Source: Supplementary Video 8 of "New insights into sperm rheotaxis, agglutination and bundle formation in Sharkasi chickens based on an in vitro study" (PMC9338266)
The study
The authors load freshly collected, diluted semen from Sharkasi (naked neck) roosters into a microfluidic channel roughly modelling the cross-section of the hen's sperm storage tubules. They study how the sperm move and behave, singly or together, when fluid flows past them.

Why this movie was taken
It belongs to the part on response to flow velocity, with flow above the usual average of about 33 µm/s. Flow is driven by hydrostatic pressure (a height difference between two reservoirs). The sperm are untreated and unlabelled; this appears to be phase contrast on an inverted microscope, so there are no fluorescent markers. Single panel with black side bars. The channel is the band between the two long, slightly tilted side walls; it is stated to be 200 µm wide and 20 µm high. No scale bar, clock or flow arrow is visible in the frames supplied; flow direction, frame rate, playback speed and real duration are not stated for this movie.

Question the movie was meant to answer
How do the sperm in the channel behave, in their movement and their relation to each other and to the walls, when the flow is fast?

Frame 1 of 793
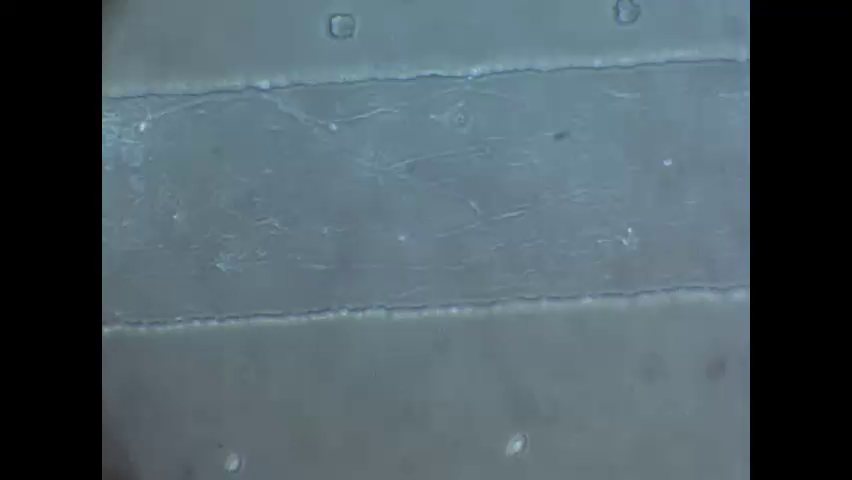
The system is rooster sperm in a shallow channel that stands in for a hen's sperm storage tubule. Each cell is a thread about 100 µm long in this strain (PMC9640612): a slender, slightly curved head, a short midpiece carrying mitochondria, and a long flagellum whose dynein-driven bending pushes the cell forward. In hens, sperm stay in these tubules for days to weeks. One proposal is that they hold position by swimming against fluid in the lumen; another, from quail, is that they lie quiescent there (PMC4664960). In other sperm, shear near a surface turns cells upstream (rheotaxis), because the head stays near the wall while the flow swings the tail downstream. Sharkasi sperm also line up within seconds into motile, thread-like bundles that tend to stick to channel walls (PMC9640612). Fast flow tests whether cells and bundles can still orient, hold on or keep together.

At this moment many sperm appear as fine streaks lying mostly along the channel, an alignment that shear, swimming or both could produce. Longer, thicker strands near one side wall, some ending in bright bodies, are probably such bundles. Two meet at a spot on that wall and slant into the lumen, which suggests attachment there. Small clumps, perhaps sperm stuck to each other or to debris, sit elsewhere in the lumen. A single frame cannot show who is swimming, drifting or anchored, nor which way the fluid runs.

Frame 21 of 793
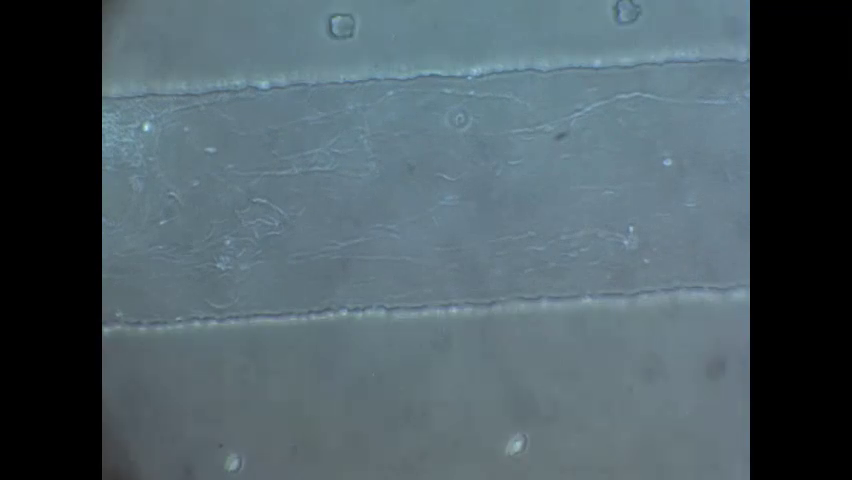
Fluid is probably moving toward the left end of the channel, and some sperm are resisting it. The bright body at the end of a wall strand barely moves at first, then drifts left ever faster, about 110 µm in all. Mid-channel, a group of sperm keeps its right-hand edge nearly in place while threads about one sperm length long fan out to the left. That fits heads held upstream and flagella trailing downstream, by swimming against the flow, sticking to the floor or roof, or both; the heads are not resolved well enough to decide.

The strand slanting from the wall toward that group has gone, so the attachment suggested there was brief. Near the same wall farther right, a wavy strand has lengthened leftward to roughly 200 µm, too long for one cell, so probably several sperm lying together. Two clumps stay put, apparently stuck, and looped flagella now show beside one of them. The body's late speeding up could mean release from the strand or rising flow.

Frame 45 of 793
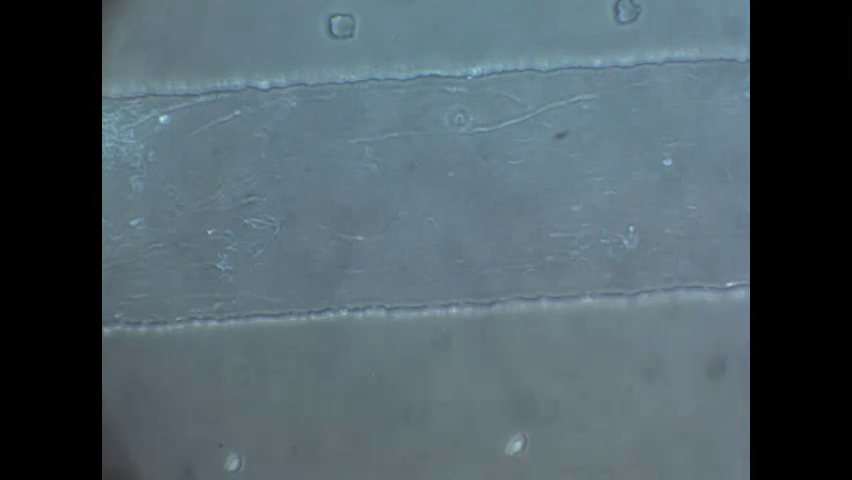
The flow is winning against many of the loosely held sperm, while firmly attached ones stay. The mid-channel group that held its upstream edge comes apart within a few frames: its threads draw out leftward and most are gone by the end. Short remnants stay where that edge lay, so a few cells were probably stuck there while the rest were only loosely joined. Threads near the opposite wall also clear. The looped flagella and two clumps remain, the loops bending and shifting around a fixed site, which could be active beating or flow-driven flapping.

The wavy strand comes away from the wall farther upstream and slides left but stays continuous at about 220 µm, so its sperm, if it is a bundle, travel together. Two short threads drift left with a bright end upstream, perhaps sperm facing the flow but carried backward.

Another bright body, beside the wall strand at the downstream end of the view, creeps about 15 µm upstream, then stalls. It is therefore not a reliable flow tracer; swimming sperm may be towing it, or local flow may be uneven.

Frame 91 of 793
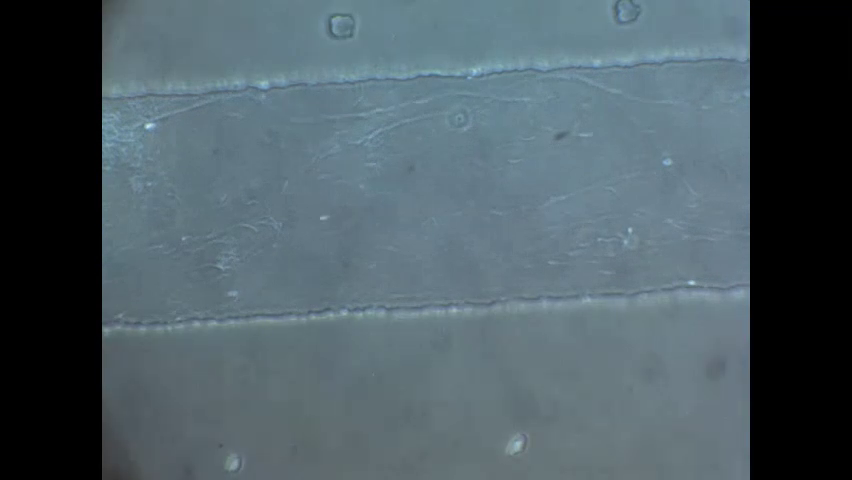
Some sperm are holding position while the fluid sweeps past. A small bright body near the opposite wall passes at 9–10 µm per frame on average, over about 400 µm. This strengthens the leftward reading of flow and makes a better tracer than the bright body on the downstream wall strand, which moves to and fro with a net slip of only about 12 µm downstream, as if tethered by its now straight strand.

The wavy strand, or one like it, slides left, then stops with its upstream end near the ring-shaped feature. For about the last 30 frames that end stays put while its downstream part frays into finer threads. This supports a bundle of sperm, and the fraying suggests loosely associated cells. Matched swimming or adhesion could hold it. By frame 65 a second strand of about 270 µm, far too long for one cell, lies closer to the same wall, its upstream end about 60 µm upstream of the ring. Sperm are gathering there, perhaps because drag is lower or because some cells have stuck.

The looped flagella keep changing shape around their fixed clump; beating and flow-driven flapping remain inseparable.

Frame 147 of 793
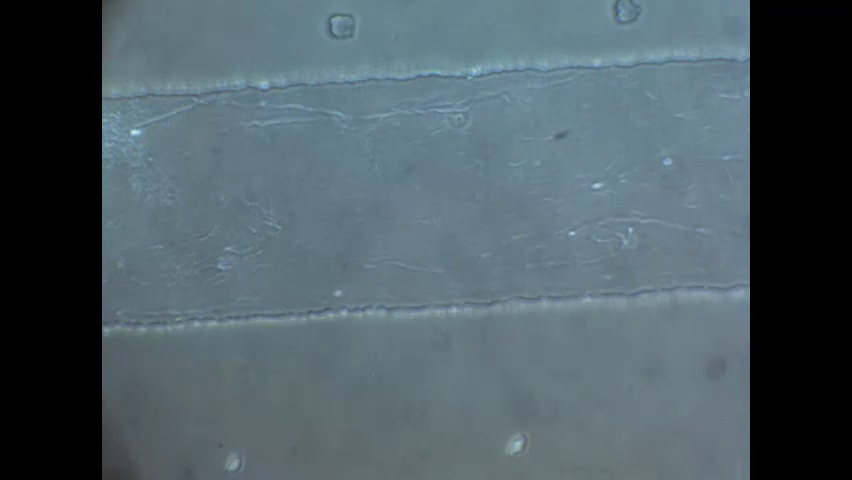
Sperm are collecting on slow, sheltered or obstructed sites while the open lumen is swept clear. Near the upper side wall, the frayed bundle swings until it lies almost along the channel, and a neighbouring strand slides downstream to meet it. Together they form a loose network that persists for about 20 frames, probably held by crossed flagella, weak adhesion or upstream swimming. A new strand of about 120 µm, probably more than one cell, drapes over the upstream clump.

The rooted flagella also obstruct passing material: a bright body in mid-lumen slows from about 5 to 1.5 µm per frame on reaching the loops, then slips past them. Another, close to the lower wall, covers about 300 µm at 5–6 µm per frame, slower than the earlier tracer, as expected where wall drag slows the fluid.

The tethered body slips about 12 µm downstream with its strand still taut, so its anchorage yields but holds.

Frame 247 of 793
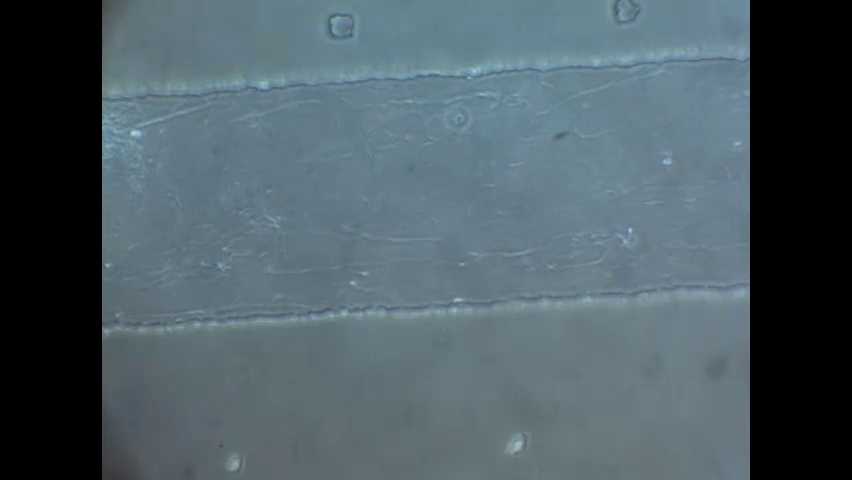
The wall-side network proves temporary, while the rooted clumps keep their places. Over roughly the first 50 frames, the upper bundle slides downstream and bows, then a long strand swings obliquely into the lumen. Its upstream end nevertheless stays about 60 µm upstream of the ring until about frame 219; the rest then slides off, leaving only thinner, frayed threads there. A new strand about 120 µm long slants from the same wall farther upstream. Loosely joined sperm thus seem to arrive, linger and peel away around a few cells that hold on.

Many sperm also pass without stopping. The strand draped over the upstream clump is drawn off downstream, and a loose group of long strands crosses mid-lumen at about frames 165–195; the clump stays, with threads trailing downstream. Near frames 213–229 a strand about one sperm long is carried broadside at roughly 7 µm per frame, its tilt reversing as it goes. A free body passes at 8–9, so slack flow is unlikely; unequal fluid speed along the strand could turn it, as could swimming. Long threads now line the lower lumen and the lower wall, so sperm are no longer concentrated at the upper wall.

The tethered body and its taut strand barely move, showing that the earlier slip did not lead to release.

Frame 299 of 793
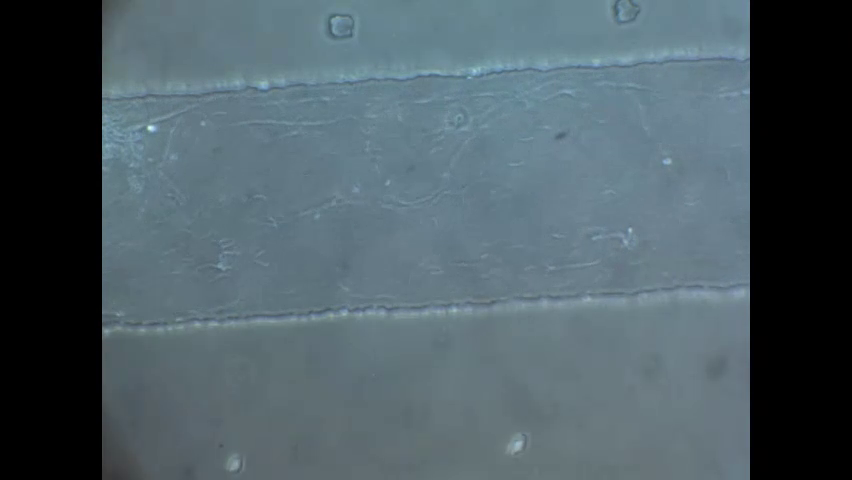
Flow eases late in the interval, at least in mid-lumen, which would let sperm turn away from the channel axis. Loose threads and bodies there drift at about 8 µm per frame early and 4–5 by the end. A strand near the upper wall, probably the one that lay just downstream of the ring, slides downstream while tilting into the lumen. It covers about 40 µm between frames 256 and 264, then slows and nearly stalls, finishing steeply across the channel beside the tethered body.

Over the last 10–17 frames that body shifts 10–15 µm upstream, out of line with its strand, as if the tether had slackened. Other threads also lie across the lumen, and a long bowed strand, too long for one sperm, arches through mid-channel. Weaker flow would explain these changes together, but swimming or tangling could also contribute.

The long threads in the lower lumen are gone, so that gathering was brief. The looped flagella largely disappear between frames 282 and 290, leaving short remnants at their fixed root: most of the looped threads were only loosely caught, whereas the root holds. The two compact clumps hold, still with threads around them.

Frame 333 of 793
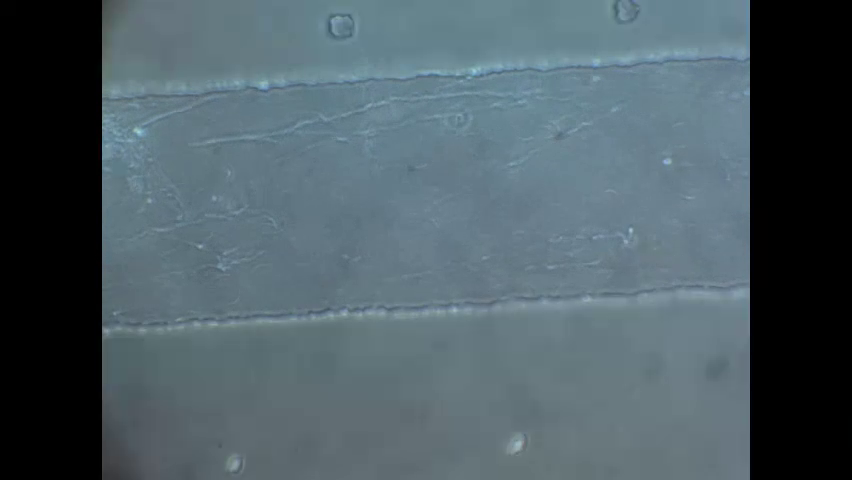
Sperm swing back into line with the channel, so the disorder at frame 299 was brief, although flow has not clearly strengthened: mid-lumen threads still drift at only about 3 µm per frame. The tethered body moves about 10 µm downstream and rejoins the line of its strand as though the slack were taken up. The bowed mid-channel strand straightens as it is carried downstream at about 4–7 µm per frame, and by the end it lies against the remnants of the looped flagella.

Near the upper wall, two strands converge into a Y by frame 316, then lie together as one continuous bundle of nearly 300 µm. Its forked upstream end sits about 60 µm upstream of the ring, where earlier wall strands also ended, and its downstream tip creeps only about 20–25 µm over the last 17 frames. Some sperm are therefore probably stuck at that upstream point while others trail from them; upstream swimming or slow near-wall fluid could help. Farther upstream, an oblique strand of about 115 µm drifts in.

The compact clumps stay put; threads trail downstream from the upstream one, but some at the other point upstream, so orientation is not uniform.

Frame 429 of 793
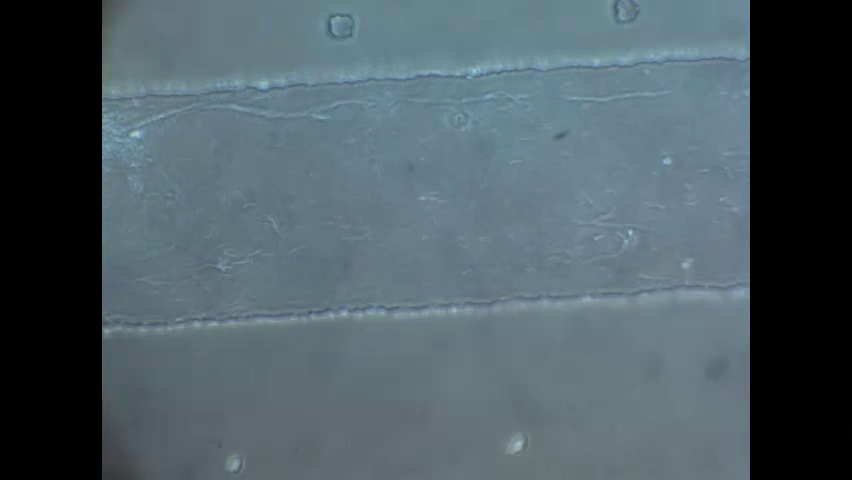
The wall-side bundle is held at its upstream end and trails downstream until it meets the taut strand of the tethered body. Its forked upstream end stays in place, while its downstream tip wanders over about 40 µm until about frame 413 and small bright bodies pass nearby, one covering about 100 µm in 16 frames if it is the same body throughout. The bundle meanwhile arches toward the wall, and by the end it appears to meet the tethered strand, with a side thread splayed from it. Adhesion at the fork is the simplest reading; slow fluid near the wall and upstream swimming could contribute. The tethered body itself barely moves.

Loosely held sperm move from one site to another. The oblique strand from upstream drifts past the ring, tilts steeply by frames 353–357 and crosses the lumen. By frames 369–381 a strand, probably the same one, lies on the remnants of the looped flagella and bends there into a larger loop, which later shortens. The loops are thus at least partly passing sperm caught on a fixed root. The long threads in the downstream lumen clear early. Later, many short streaks, probably parts of sperm, lie lengthwise in the lumen, and curved threads gather at the upstream clump, suggesting new arrivals.

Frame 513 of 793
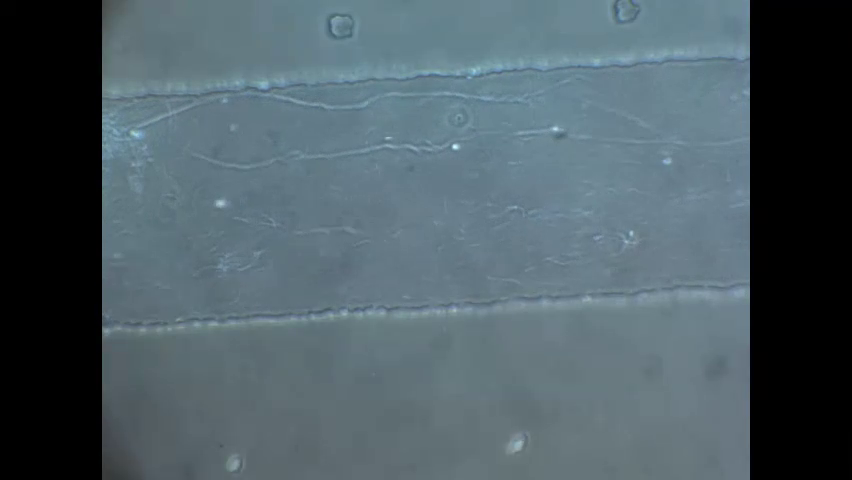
Sperm are lining up into a second long bundle while the first keeps its hold near the upper wall. Free bodies pass at very different speeds. One beside the lower wall quickens from about 12 to nearly 20 µm per frame between frames 437 and 461; a large one in mid-lumen covers about 350 µm between frames 471 and 513, at 12 µm per frame early, only about 4 near frames 480–487, then 6–12. Flow therefore probably fluctuates, although depth in the channel and contact with strands also affect a body's speed. The wall-side bundle's upstream end stays forked and nearly in place. Its downstream part swings into the lumen around frames 467–485, leaving the tethered strand, then lies back along the wall, so their junction was only loose contact.

The second bundle bows across the upper lumen by frame 485, then straightens to at least 235 µm, with finer threads continuing upstream. In a channel only 20 µm high, slow fluid also lies along the floor and roof, so sperm could hold there by swimming or sticking without a side wall.

Bundling alone does not resist flow: a strand of about 150 µm in the lower lumen advances 6–7 µm per frame, passes below the downstream clump and leaves by about frame 485. Both compact clumps stay, but the upstream one has lost its long loops.

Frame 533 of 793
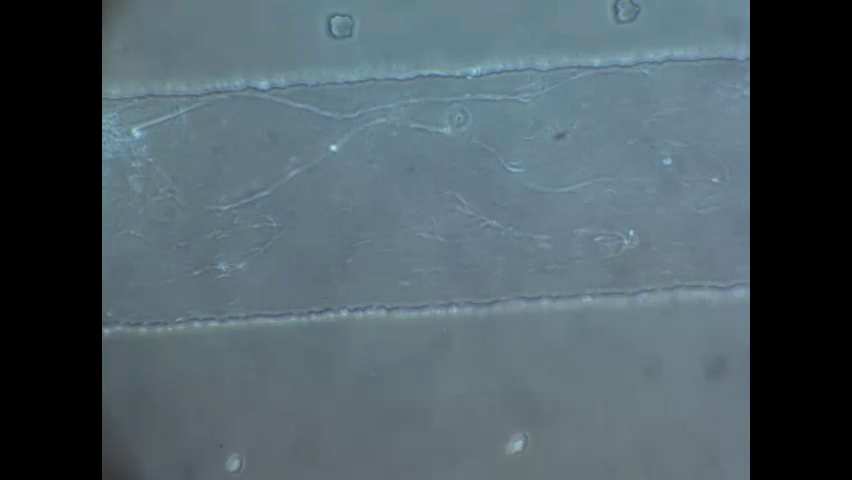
The second bundle loses its lengthwise order: it bows into a long wave and then sheds its upstream part, while the wall-side bundle holds. From about frame 520 it arches across the lumen, continuous for over 300 µm at frames 526–530. By 533 its upstream threads have separated behind a bright body, and its crest nearly meets the first bundle. Flow has probably weakened: fine threads in mid-lumen drift at only 2–3 µm per frame, and the bright body that has joined the bundle slows from about 8 to 2–3 µm per frame by frame 526 before briefly speeding up. Falling tension, buckling against a held downstream end, or collective flagellar beating could each produce the wave.

Flow has not stopped, however. Another bright body travels over 100 µm along the bundle at about 6 µm per frame although the downstream tip mainly swings sideways, so it slides past these sperm rather than carrying them along.

The first bundle's forked upstream end barely moves, though its middle bends into the lumen. Mid-lumen threads turn oblique, and loops reappear at the upstream clump, so their loss was temporary.

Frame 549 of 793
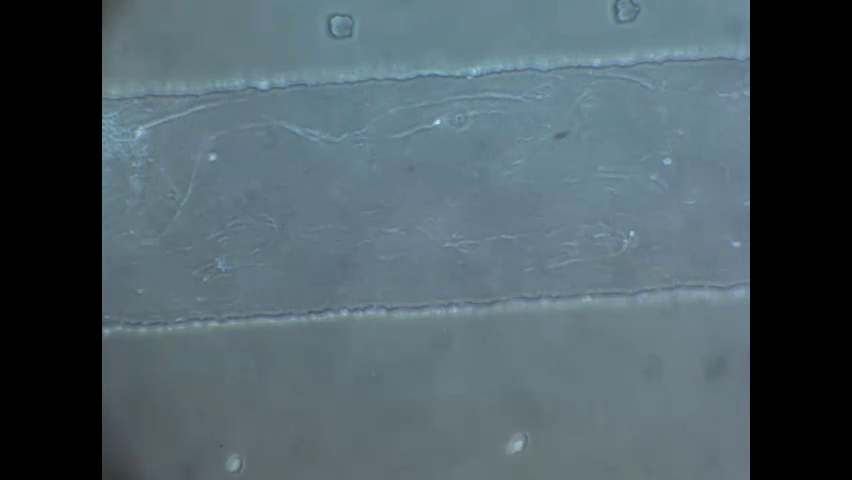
The two bundles meet and probably exchange sperm, and the wall-side bundle loses its continuity. By frames 536–541 what remains of the second bundle runs lengthwise from a bright-ended upstream tip that stays within about 10 µm beside the ring. Its bend travels downstream roughly 150 µm, somewhat faster than a free body passing at 6–8 µm per frame. This fits steady drag pulling the held part straight and carrying the slack along, though flagellar beating could contribute.

The bundles touch by frames 541–544. By 549 the wall-side bundle's slanting downstream part has left the wall, and a shared, dipping strand lies in the upper lumen, separated by gaps from both upstream remnants. Entanglement or weak adhesion could join them, with drag then splitting the network. The wall-side bundle's forked upstream end still holds upstream of the ring, so the failure lies along its length, not at its root.

Mid-lumen threads return largely lengthwise. Both compact clumps and the tethered body hold, so anchored sites outlast contacts between bundles.

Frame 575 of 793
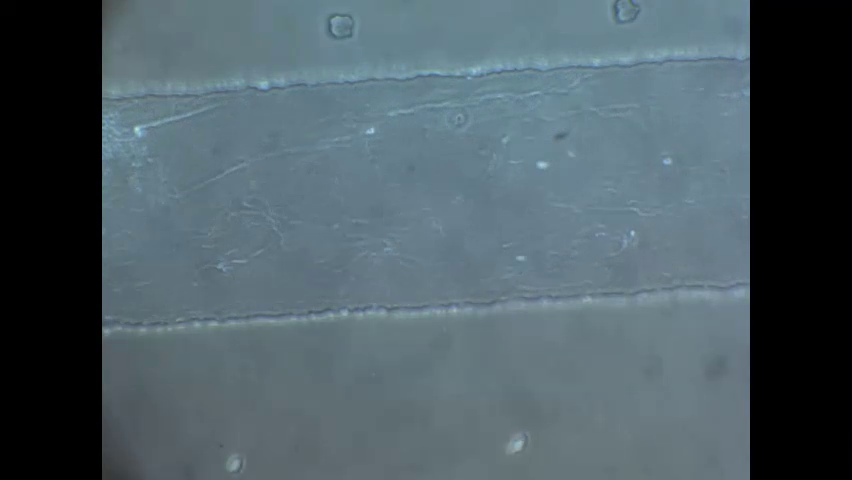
The two bundles rejoin into one strand that flow pulls straight, but its hold fails gradually. The separation at frame 549 was not final: by frame 553 their strands converge again, and by frames 558–571 they form one nearly continuous line of about 300 µm, its dip flattening as tension would predict. The bright body, formerly the second bundle's upstream tip, slips about 48 µm downstream by frame 562, then almost stalls until frame 571. Free bodies keep passing at 7–10 µm per frame, so weaker flow is unlikely to explain the stall; taut, entangled flagella, adhesion or upstream swimming could. By frame 575 gaps open beside the body, suggesting that drag again exceeds these weak links.

In the lower lumen, a small tangle of threads drifts only about 2 µm per frame, probably slowed by surface contact or swimming. Above it, a mid-lumen strand nearly 200 µm long appears by frame 562, kinks, shortens and is gone by 575. Both compact clumps and the tethered body hold.

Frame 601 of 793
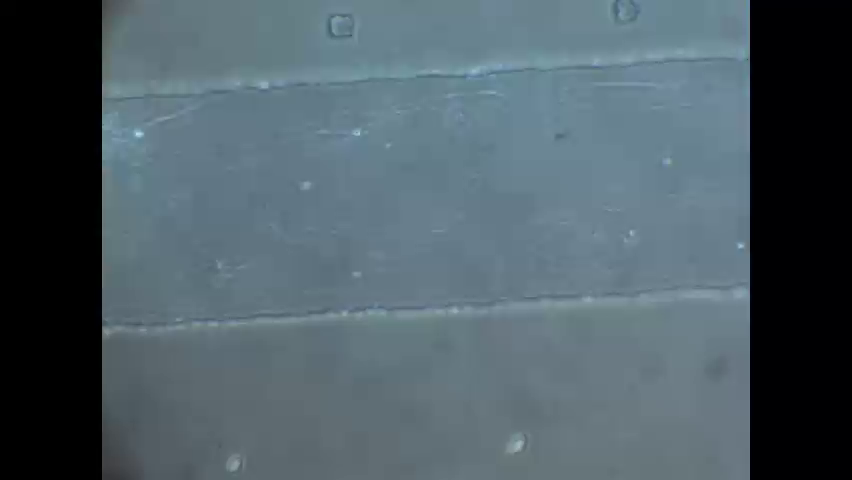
The wall-side bundle mends its break, but its grip then slips again. Between frames 575 and 588 the upstream strand slides downstream past the bright body and overlaps the downstream threads, closing the gaps seen at frame 575. By frames 592–597 threads from both sides converge on the body, probably entangled or weakly adherent there. The body itself stays put until about frame 592, then slips about 12 µm downstream by 601, while a free body in mid-lumen passes at roughly 7–10 µm per frame. The added strand may increase the drag on this site, although a late rise in flow would also fit, because free bodies move fastest over the last few frames.

The slow tangle in the lower lumen is drawn out lengthwise and lost by about frame 588, so its surface hold or swimming was insufficient. Both clumps and the tethered body remain. Most fine threads seem to vanish at frame 601, but that frame is smoothed by compression, so it does not show that the sperm were swept away.

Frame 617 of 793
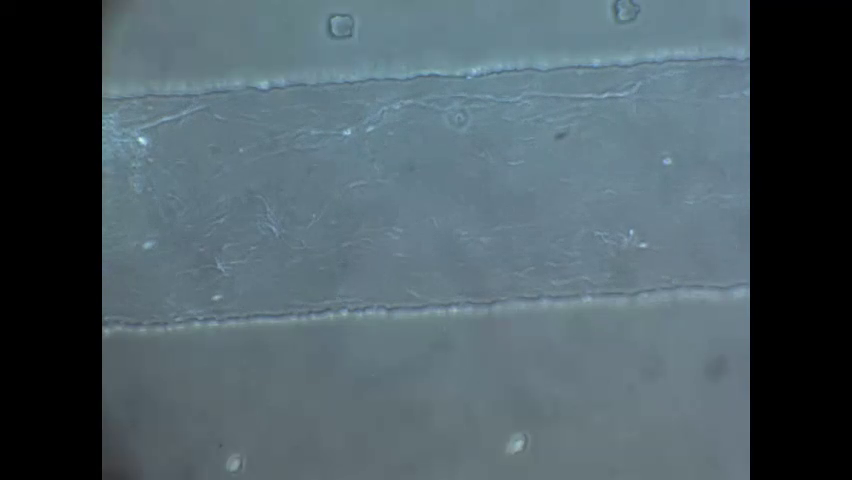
The wall-side bundle regains a continuous line while still slipping slowly. Threads are splayed around its bright body at frame 604, but by 617 they form one wavy strand of roughly 300 µm, its upstream end slanting toward the upper wall. The body slips only about 9 µm, while free bodies in the lumen average 5–9 µm per frame, so entanglement, slow surface fluid or upstream swimming still resists drag. A second bright body creeps about 1 µm per frame into line with the bundle, probably snagged by its flagella.

Downstream of the bundle, a bowed strand of about 150 µm trails into the lumen at frame 609 and is gone by 612. The rooted flagella form a branched tuft that changes shape in place; a free body passes above it, then veers about 50 µm toward the lower wall, perhaps following flow deflected by held sperm. Both clumps hold, and fine threads reappear from frame 604, confirming that frame 601 only obscured them.

